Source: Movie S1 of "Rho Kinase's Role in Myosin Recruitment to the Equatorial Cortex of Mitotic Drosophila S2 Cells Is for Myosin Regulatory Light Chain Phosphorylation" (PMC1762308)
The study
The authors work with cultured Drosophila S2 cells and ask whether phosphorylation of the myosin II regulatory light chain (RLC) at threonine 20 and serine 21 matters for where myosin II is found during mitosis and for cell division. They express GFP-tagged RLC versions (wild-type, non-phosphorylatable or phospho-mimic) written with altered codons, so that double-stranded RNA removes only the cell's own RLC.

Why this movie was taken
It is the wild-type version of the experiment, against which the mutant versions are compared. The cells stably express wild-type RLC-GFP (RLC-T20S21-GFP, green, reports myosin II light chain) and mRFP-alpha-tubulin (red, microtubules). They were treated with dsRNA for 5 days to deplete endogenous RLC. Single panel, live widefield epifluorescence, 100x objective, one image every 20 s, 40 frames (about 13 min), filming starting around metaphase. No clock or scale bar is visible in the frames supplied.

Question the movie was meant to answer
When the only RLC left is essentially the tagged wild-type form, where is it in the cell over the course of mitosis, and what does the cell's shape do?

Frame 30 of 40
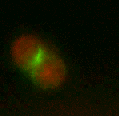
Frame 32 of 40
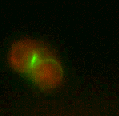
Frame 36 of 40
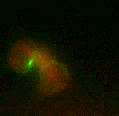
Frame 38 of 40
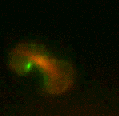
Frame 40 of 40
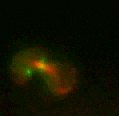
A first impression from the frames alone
One myosin line appears to resolve into a spot off the bridge and a focus on it, after passing through a hooked, connected form. Seen: around frames 34-35 the RLC-GFP line is J-shaped, and its inner end curls toward the place where the tubulin bundle appears in frames 36-37. RLC-GFP haze links the two in frames 36-37. By frame 38 the line is a compact spot kept by one daughter. By frame 40 the spot is dimmer and a separate RLC-GFP bar crosses the tubulin rod. Established: a closed contractile ring normally matures around the bundled central spindle, and other S2 cell work describes ring material being shed or retained during the transition from contractile ring to midbody ring. Inference: the notch spot could be excess ring cortex detached from the true midbody-ring precursor and kept by one daughter. The connected intermediate makes this more interesting than two unrelated pools. However, the pair rolls in the same frames, so two parts of a tilted ring at different depths could look similar.

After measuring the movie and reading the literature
Myosin spot left beside the newly forming midbody
In one dividing fly cell (1 of 1 wild-type division available), the bright myosin line at the closed furrow shrinks to a spot on one daughter's edge while a second myosin focus sits on the microtubule bridge; whether one gave rise to both is not shown.

When an animal cell pinches in two, the myosin ring that closes the furrow normally ends up around the packed microtubules of the bridge. In the one wild-type division available (1 of 1), this looks less tidy. The missing evidence comes first: nothing here shows that one myosin line split into two, and the test closest to that question went against it.

What is seen is firm. After closure (frames 17-18) the brightest myosin can be followed without large jumps to frame 39. It leaves the furrow centre, shortens from 16.5 to 5.8 px and becomes a spot at the notch edge of one daughter. By frames 38-40 a second focus stands on the tubulin rod, 13-14 px away. It is not colour leakage: a spindle of equal tubulin brightness gives green of 53-61, against 151. Spot and focus are both compact in the same frames.

The hooked, connected form is doubtful. The bridge comes into focus in just these frames; its sharpness rises five-fold. When the final bridge focus is blurred to match frames 35-36, it gives green of 78-93, close to the 92-96 measured. Most of the linking haze may therefore be a bridge focus already present and out of focus. Brightness also does not trade consistently: between frames 35 and 37 the spot gains while the bridge loses.

The tilted-ring rival fits poorly, because the rod runs through one point and misses the other, whereas Movie S3 shows two close lobes flanking the tubulin. The stronger rival is ordinary cortical myosin. An arc lies on the other daughter in frames 31-35, S3 has transient cortical foci, and S5 has several off-bridge cortical foci after closure. None sits at the notch. The furrow is also defocused in frames 19-29, so the spot's identity with the ring is inferred. I give leftover furrow myosin about 50% and cortical myosin about 33%.

It repeats in 0 of 2 movies that reach a midbody, both phospho-mimic. S2 and S4 never furrow.

The paper reports midbody RLC-GFP in late telophase but not this spot; its panels for this cell stop near frame 17. All figures were opened. The nearest opened work describes Anillin-septin shedding from late rings in the same cell type, said to lack actomyosin, and HeLa bridge tubules, one moving to one daughter. A myosin remnant would be a modest extension. Confocal stacks of several wild-type cells with Anillin and a membrane marker would settle it.

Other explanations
(1) Cortical or bleb myosin of the daughter, or an edge-on fold where two cortices overlap, never part of the ring (about 33%). For: a cortical arc on the other daughter in f31-35; S3 has transient cortical foci at f64-76; S5 has off-bridge cortical foci in f46-66, contrast 25-64, on both daughters, so such patches are common after closure. Against: those are not at the notch, and this spot tracks back to the furrow. (2) One intact tilted ring seen as two sides (about 12%). For: arch-like look in f34-36, rolling. Against: the rod runs through one point and misses the other by 13-14 px; in S3 f120 two lobes 5 px apart flank the tubulin, although S3 may have another pixel scale and is a phospho-mimic. (3) Leakage, compression or noise (about 2%): excluded by spindle green and persistence. (4) Defect of this cell from RLC depletion or expression (about 3%): binucleate rate is rescued in this line (Fig 2B), but one cell cannot exclude it.

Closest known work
Nearest, opened: PMC7575755 (Carim 2020, passages). In S2 cells the late contractile/nascent midbody ring sheds membrane with Rho1, Anillin and septin, said to lack actomyosin. Same: cell type, stage, material leaving the ring. Different: here the off-bridge spot is myosin light chain. PMC3909275 (Renshaw 2014, opened, passages): HeLa bridges extrude anillin-septin tubules, one seen moving to one daughter. Same: material retained by one daughter. Different: cell type, protein, tubule form. PMC1762308 (source, opened): midbody RLC-GFP only. What is left as new: at most a myosin-positive remnant, in 1 cell, with ring origin unproven. El Amine 2013 and Hickson & O'Farrell 2008 could not be opened under the ids tried. PMC8600141, PMC9730121 and PMC12013513 were seen only as search openings. No opening among eight searches described a myosin remnant on one daughter, which is a limited search.

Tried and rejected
Leakage and repeated frames: rejected. Mirror-side profiles as proof of a link: withdrawn, since the line's own axis contaminates them and defocus accounts for most of the haze. Conserved-pool transfer: not supported, opposite trend only in f38-40 and the reverse in f35-37, with saturation. Moving apart: withdrawn (13.0 to 14.3 px only). Wide-aperture bridge green (f34-40: 73, 76, 78, 75, 78, 83, 89) changes little until f39, which favours a bridge pool already present. Repeat in S3: a persisting focus leads into the midbody and the other fades. S5: one focus on the rod, with weaker cortical foci elsewhere, none kept at the notch.

